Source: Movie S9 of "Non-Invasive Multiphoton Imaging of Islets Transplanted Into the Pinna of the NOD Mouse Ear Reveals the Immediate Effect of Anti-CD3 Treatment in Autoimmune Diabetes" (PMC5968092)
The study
The authors graft pancreatic islets into the ear pinna of diabetes-prone NOD mice and image the immune cells there through the skin of living, anaesthetised mice by multiphoton microscopy, before and after antibody treatment.

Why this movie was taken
It is the after-treatment half of a pair (Movie S8 is before). Islets from NOD-scid mice were grafted into a NOD-hCD2-GFP recipient, which was given non-FcR-binding aglycosyl anti-CD3 antibody (20 µg i.v. in the methods); imaging started no more than 5 min after injection. Green: GFP T cells. Red: blood vessels (injected Q-dots). Blue: collagen (second harmonic signal). The islet itself has no stated label. Round holes in the collagen are hair follicles, according to another movie's legend. Single panel, from Z-stacks; 60 frames, printed clock 0 to about 33 min 25 s (about 34 s per frame; caption says 32 min). Scale bar 90 µm. Day after grafting is not stated for this movie.

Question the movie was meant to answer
How do the T cells at the graft behave after anti-CD3 injection, compared with before?

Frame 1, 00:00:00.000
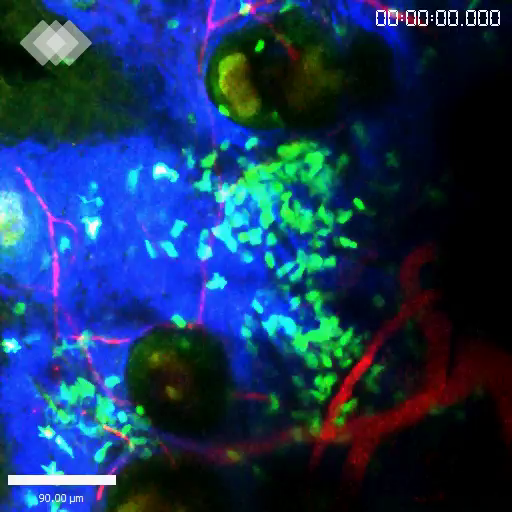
The host's T cells are attacking, or at least have infiltrated, a site in the ear dermis where grafted islet tissue sits. The islet donors were NOD-scid mice, which lack lymphocytes, so the GFP T cells must come from the diabetes-prone recipient. Donor and host share the NOD background, so the likely targets are islet self-antigens rather than foreign tissue antigens. In autoimmune diabetes, such cells leave the blood, crawl through tissue and pause where their T-cell receptors meet islet antigen on presenting cells. Anti-CD3 binds the CD3 chains of that receptor complex. The aglycosyl form is poorly cross-linked by Fc receptors, so it is thought to give only a weak, partial signal. The movie asks whether this changes how the cells crawl, stop or stay.

T cells are packed by the dozen into a large aggregate beside branching vessels, with a smaller group near a hair follicle and scattered cells in the collagen. The before-treatment movie shows both groups in the same places, so the antibody did not create them. Many T cells are elongated, a shape typical of crawling lymphocytes, but one frame cannot show movement. A few brighter, branched cells in the collagen may be autofluorescent resident cells. Antibody is already circulating, so this is an early treated state, not a baseline.

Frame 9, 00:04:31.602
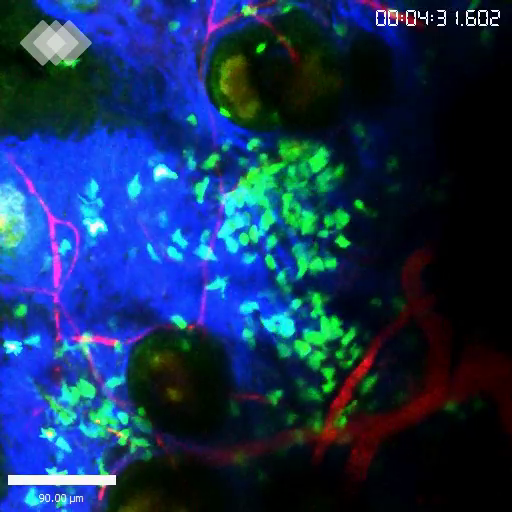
Most T cells stay close to their places while changing shape, yet they are already far livelier than before the antibody. The trio in the collagen beside the large aggregate keeps its arrangement, its members shifting only about 2, 4 and 9 µm in 4.5 minutes while becoming shorter or more irregular. Motile T cells in other tissues often cover several micrometres per minute, so the elongated shapes do not mean rapid crawling. In the before-treatment movie of this same graft, however, T cells barely moved or changed shape over half an hour, whereas here the aggregate reorganises within minutes.

In other work, strong T-cell receptor signalling raises calcium and acts as a stop signal. Fresh arrest by anti-CD3 does not fit this difference; a loosened hold, perhaps through interrupted antigen contacts, fits better, although a change in temperature, perfusion or anaesthesia between the movies could also mobilise cells. Deep vessels and follicle autofluorescence dim while superficial structures persist, suggesting focus drift that could exaggerate some shape changes. No mass exit or recruitment is visible.

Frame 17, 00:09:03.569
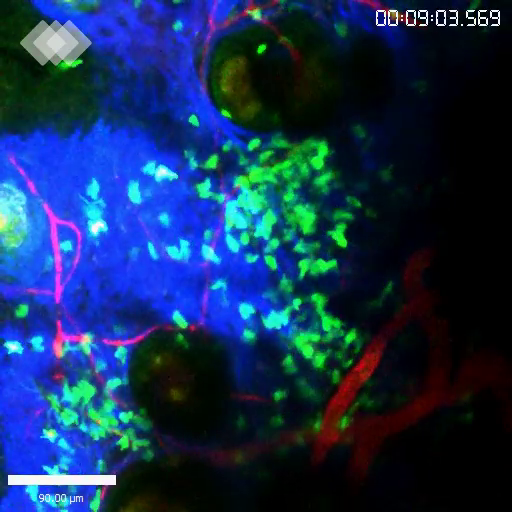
The T cells keep contracting and reshaping near their places, so little net travel has developed past nine minutes. The trio in the collagen still has its arrangement, although its middle member is now a U shape that may be two touching cells. At the aggregate's outer edge, one compact T cell becomes elongated with little net displacement. This suggests that the actin cortex stays active even where crawling does not progress, a pattern compatible with cells probing their surroundings or keeping loose contacts, though neither signalling nor contact is measured.

The lower part of the aggregate loosens and looks sparser beside the vessel, but no T cell can be traced into the blood, so local rearrangement or a change in sampled depth is more likely than exit.

That vessel's Q-dot-filled lumen widens from roughly 10 to 15 µm, mostly after six minutes, while the neighbouring larger branch stays near 16 µm. The difference argues against focus drift alone and suggests local dilation, perhaps of an arteriole. The same segment narrowed from about 14 to 10 µm before any antibody was given, so spontaneous changes in tone could explain it without anti-CD3.

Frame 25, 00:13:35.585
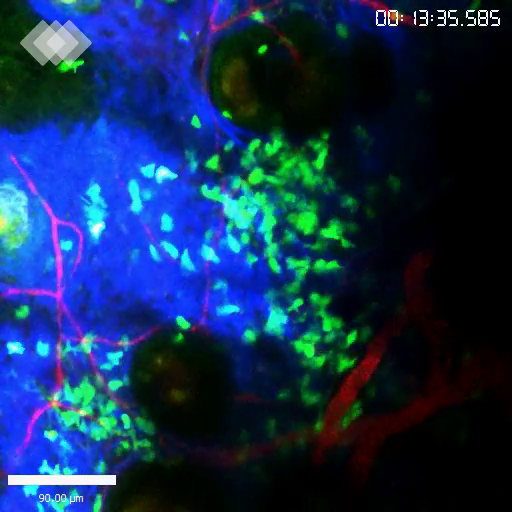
The T cells are still mostly confined to the infiltrate, but some now crawl slowly. A rounded cell in the collagen near the follicle, at the aggregate's lower edge, lengthens and moves about 14 µm away from the aggregate, roughly 3 µm per minute, toward a thin vertical capillary. Its actin machinery can therefore polarise and drive directed travel with anti-CD3 present, although antibody binding to this cell is not shown. The U-shaped cell of the trio separates into two cells, confirming a contact between them, while its flanking neighbours barely move. Within the aggregate, T cells line up into short strings that then bend or break apart, probably by squeezing along shared tissue gaps. No comparable travel or string formation appears in the before-treatment movie of this graft, so the change is toward mobilisation. The mixture of crawlers and stationary cells may reflect uneven antigen contact, uneven antibody effect or ordinary variation.

The dilated vessel widens no further. Near the smaller T-cell group, one capillary branch fades as others fill, perhaps because flow is switching routes, though a focus shift could mimic this.

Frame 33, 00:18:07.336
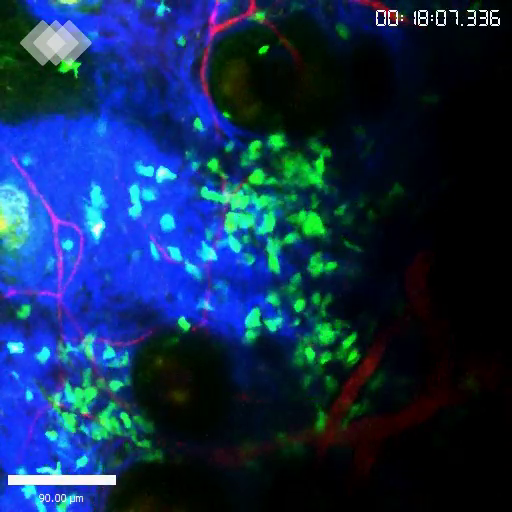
The T cells remain gathered at the graft, but contacts between them are being remodelled and slightly more cells are rounded. A horizontal string in the large aggregate contracts into a compact clump, and a blurred cluster near the follicle below it resolves into separate, blocky cells. The shift is modest: clearly elongated outlines fall from about four in ten to one in three. Rounding can follow T-cell receptor signalling, but it also occurs between steps of crawling, and a small depth shift could make cells look more discrete.

Crawling continues with direction. The same T cell that left the aggregate's lower edge moves another 20 µm toward the vertical capillary, roughly 4 µm per minute, and ends overlapping it; whether it touches or enters the vessel cannot be judged. The former trio cells shift only about 2–8 µm, the fastest also heading toward that capillary.

The capillary brightens with Q-dots between about 14 and 16 minutes and fades again while nearby branches change little, which supports intermittent flow, although focus may contribute. The dilated vessel narrows from about 14 to 12 µm while its larger neighbour changes little, so its widening may be transient. No mass exit is visible.

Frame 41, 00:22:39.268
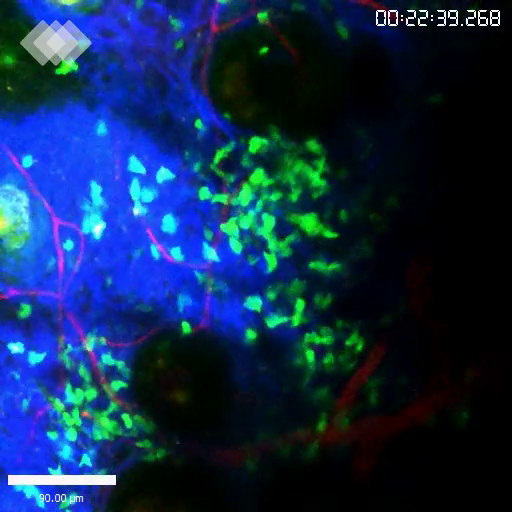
A T cell is crossing open collagen and passing a capillary, the clearest directed journey so far. The crawler from the aggregate's lower edge slows for about two minutes where it overlaps the vertical capillary, then speeds up and emerges on the far side, roughly 50 µm from its 9-minute position at about 4 µm per minute. Its GFP weakens as it passes, so it probably slips above or below the vessel; entry and re-exit cannot be excluded in this projection, but nothing shows it. Another T cell follows: above the lower follicle it separates from the cell beneath it, moves about 10 µm in under two minutes, then nearly halts. Such stop-and-go crawling could reflect intermittent antigen contact or ordinary searching.

Elsewhere, T cells re-polarise inside the infiltrate. The compact clump at the aggregate's outer side draws out into a long, tapered form and a neighbouring group flattens into a narrow band, so rounding is reversible. In the collagen, an hourglass-shaped body resolves into two adjoining cells, either separating partners or, less likely, a division.

Superficial capillaries become continuous as the larger vessels fade. This points to depth drift, which may also explain the sparser lower aggregate.

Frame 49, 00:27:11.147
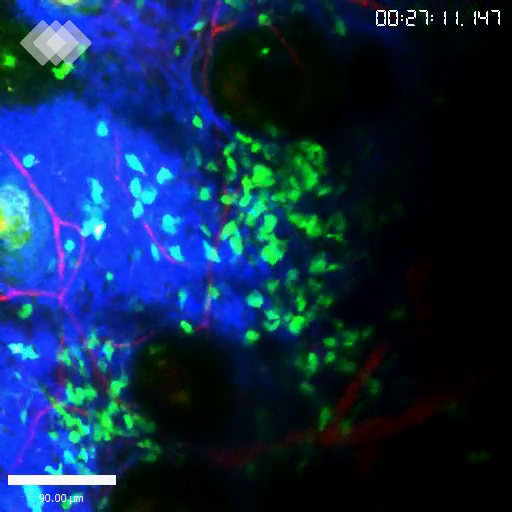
The T cells stay inside the infiltrate and keep cycling between stretched and rounded shapes, each on its own schedule. At the outer side of the aggregate, the narrow band seen last time shortens within about two minutes and the tapered form later retracts. Meanwhile a curved cell at the aggregate's edge by the upper follicle straightens, and a blocky one beside it draws out late into a short string, possibly two cells. Most of this reshaping leads to little travel.

Such unsynchronised cycling probably reflects local, short-lived contacts or confinement more than one signal reaching all cells together, though uneven anti-CD3 binding remains possible. The rounded cells in the collagen still hold their positions.

The crawler that passed the vertical capillary has stopped just beyond it, shifting about 5 µm, mostly early on; its GFP sharpens and brightens, perhaps because it lies at a better depth. From the collagen side, a former trio cell reaches the same capillary after moving roughly 10–15 µm, though it grows faint and merges with a dim neighbour there. T cells may therefore be using the vessel's surroundings as a path or stopping place. Neither is seen inside the lumen, and no mass exit is visible.

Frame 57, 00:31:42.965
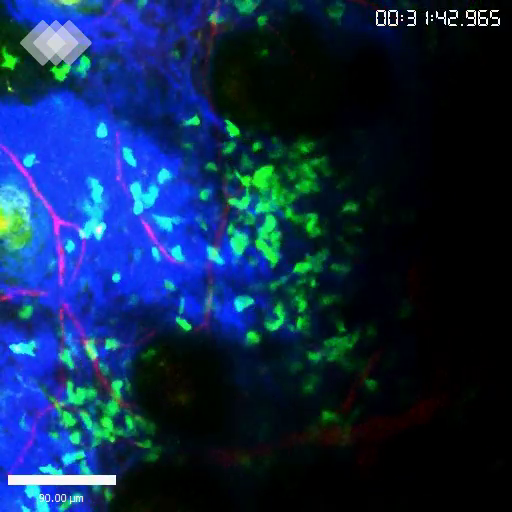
Half an hour after the movie began, the T cells remain at the graft and are actively reshaping, so anti-CD3 has neither frozen them nor visibly cleared them. A cell in the collagen that had stayed rounded turns spiky, then stretches into a tapered form with little net travel. In the aggregate, a cell beside the large bright clump extends a thin process. These extensions show that long-lived rounding did not mean lost motility machinery; they are probably actin-driven probing of collagen gaps or neighbouring cells.

Travel is rare but comes in bursts. A T cell that had paused at the aggregate's lower edge sets off near 30 minutes, covering about 10 µm in two minutes along the course the earlier crawler took. Another moves a similar distance toward the upper follicle. Pauses broken by bursts could reflect antigen contacts forming and failing. In the same graft before treatment, no tracked cell moved this far this quickly, so the antibody period goes with release of some cells rather than new restraint; partial blockade of receptor contacts is one possible explanation.

The looser upper aggregate is weak evidence of dispersal, because the deeper vessels fade too, again suggesting depth drift.

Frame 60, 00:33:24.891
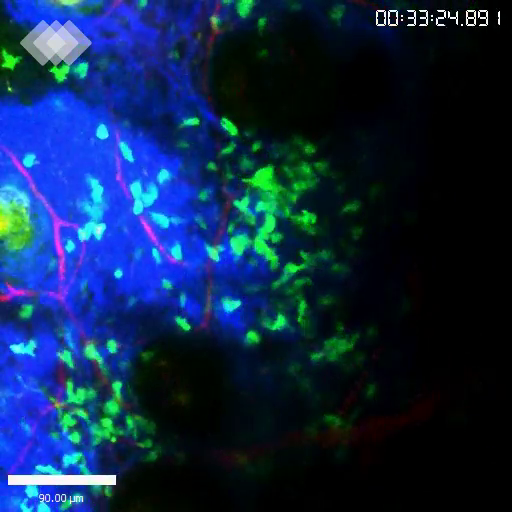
The T cells finish the movie as they have spent most of it: gathered at the graft, reshaping constantly, with only a few travelling. The cell leaving the aggregate's lower edge keeps moving out through the collagen toward the thin vertical vessel, covering about 10–11 µm in 1.7 minutes. It goes from blocky to wedge-shaped, as in a polarised crawling lymphocyte, and slows as it goes. This burst of about 6 µm per minute shows that at least one cell can still crawl at a normal-looking pace. It is the second T cell to take this route toward the vessel, so a collagen gap or a local chemical cue may guide them, though neither is labelled.

Nearby, the cell in the collagen keeps its taper and barely travels, a thin process beside the large clump shortens, and two cells near the upper follicle lengthen into rods. Restraint is therefore local and intermittent, and it predates the antibody: in the before-treatment movie nearly every T cell at this graft stayed still. Islet antigen or tissue crowding could impose it, and anti-CD3 may be weakening it.

Fading lower vessels again suggest depth drift. I see no mass exit.

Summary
Diabetes-prone host T cells infiltrate a site in the ear dermis where NOD-scid islets were grafted, and anti-CD3 reaches them through the blood. In general, T cells crawl by actin-driven polarity and slow when their receptors signal strongly.

At 0 min, dozens of T cells already form a large aggregate, with a smaller group near a follicle; both were there before the antibody. By 4.5–9 min, most cells change shape with little travel. From about 10 min one T cell leaves the aggregate's lower edge and crawls through collagen at 3–4 µm per minute. It overlaps a thin capillary at 18 min and passes to its far side by about 22 min, roughly 50 µm in all, then stops. At 16–20 min slightly more cells look rounded, but this reverses, and cells stretch and retract out of step with each other. At 31–33 min a second cell takes the same route, reaching about 6 µm per minute.

The infiltrate persists and I see no mass exit. Its sparser look late on coincides with fading deep vessels and follicle autofluorescence while superficial cells and capillaries appear, so it is probably largely depth drift. Receptor signalling itself is not measured.

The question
After anti-CD3, T cells stay at the graft but become much more active than before. Movie S8 shows the same field before injection: over 29 min the T cells hardly move. Followed for 4.5 min, tracked spots there shift about 0.8 µm (median), against about 2 µm here, and none moves more than 9 µm, against about 7% here. The aggregate's pattern also stays far more alike over 4.5 min before (correlation 0.96) than after (0.65). The higher activity is already present in the first minutes, and the 13.5–22.5 and 31–33 min frames show the crawling best. The pair therefore argues against anti-CD3 arresting or rapidly clearing the cells and suggests that it releases some from confinement, perhaps by disturbing receptor–antigen contacts.

The cause is not proven. This is one graft, imaging brightness and depth differ between the movies, depth drift exaggerates apparent change, and tracking in the crowd is imperfect. Temperature, perfusion or anaesthesia could also change. T cells in another untreated graft (Movie S2) crawl freely, so stillness is not universal before treatment. Replicate grafts given isotype antibody, with stable depth and temperature, are needed.

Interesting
1. Two T cells leave the aggregate's lower edge along the same course toward the thin vertical capillary, about 20 min apart, and a cell from the collagen also moves to that capillary. They could be following a collagen gap, a chemokine or the vessel's surroundings. Confidence is high for the two crawlers and low for a shared guide. Three-dimensional tracks with collagen fibre mapping, and chemokine-receptor blockade, would test it. By contrast, some T cells that appear beside the neighbouring oblique capillary brighten in place, so they are probably brought into view by depth drift.

2. The vessel beside the lower aggregate widens from about 10 to 15 µm by 9 min and returns to about 10–11 µm by 22 min, while its larger neighbour stays near 15–16 µm. This could be arteriolar dilation that alters T-cell delivery. Confidence is moderate for the transient widening and low for its cause; the same vessel narrowed from about 14 to 10 µm before antibody. Control antibody, temperature monitoring and smooth-muscle labelling would help.

3. A GFP-bright cell at the lower follicle's edge and another over the upper follicle keep the same places in both movies, about an hour of imaging, while other cells become active; the upper one dims late here. They could be follicle-associated resident T cells that do not respond to the antibody. Confidence is high that they stay but low for their identity, because autofluorescence is possible. Spectral imaging and staining for CD3, CD69 and CD103 would test this.

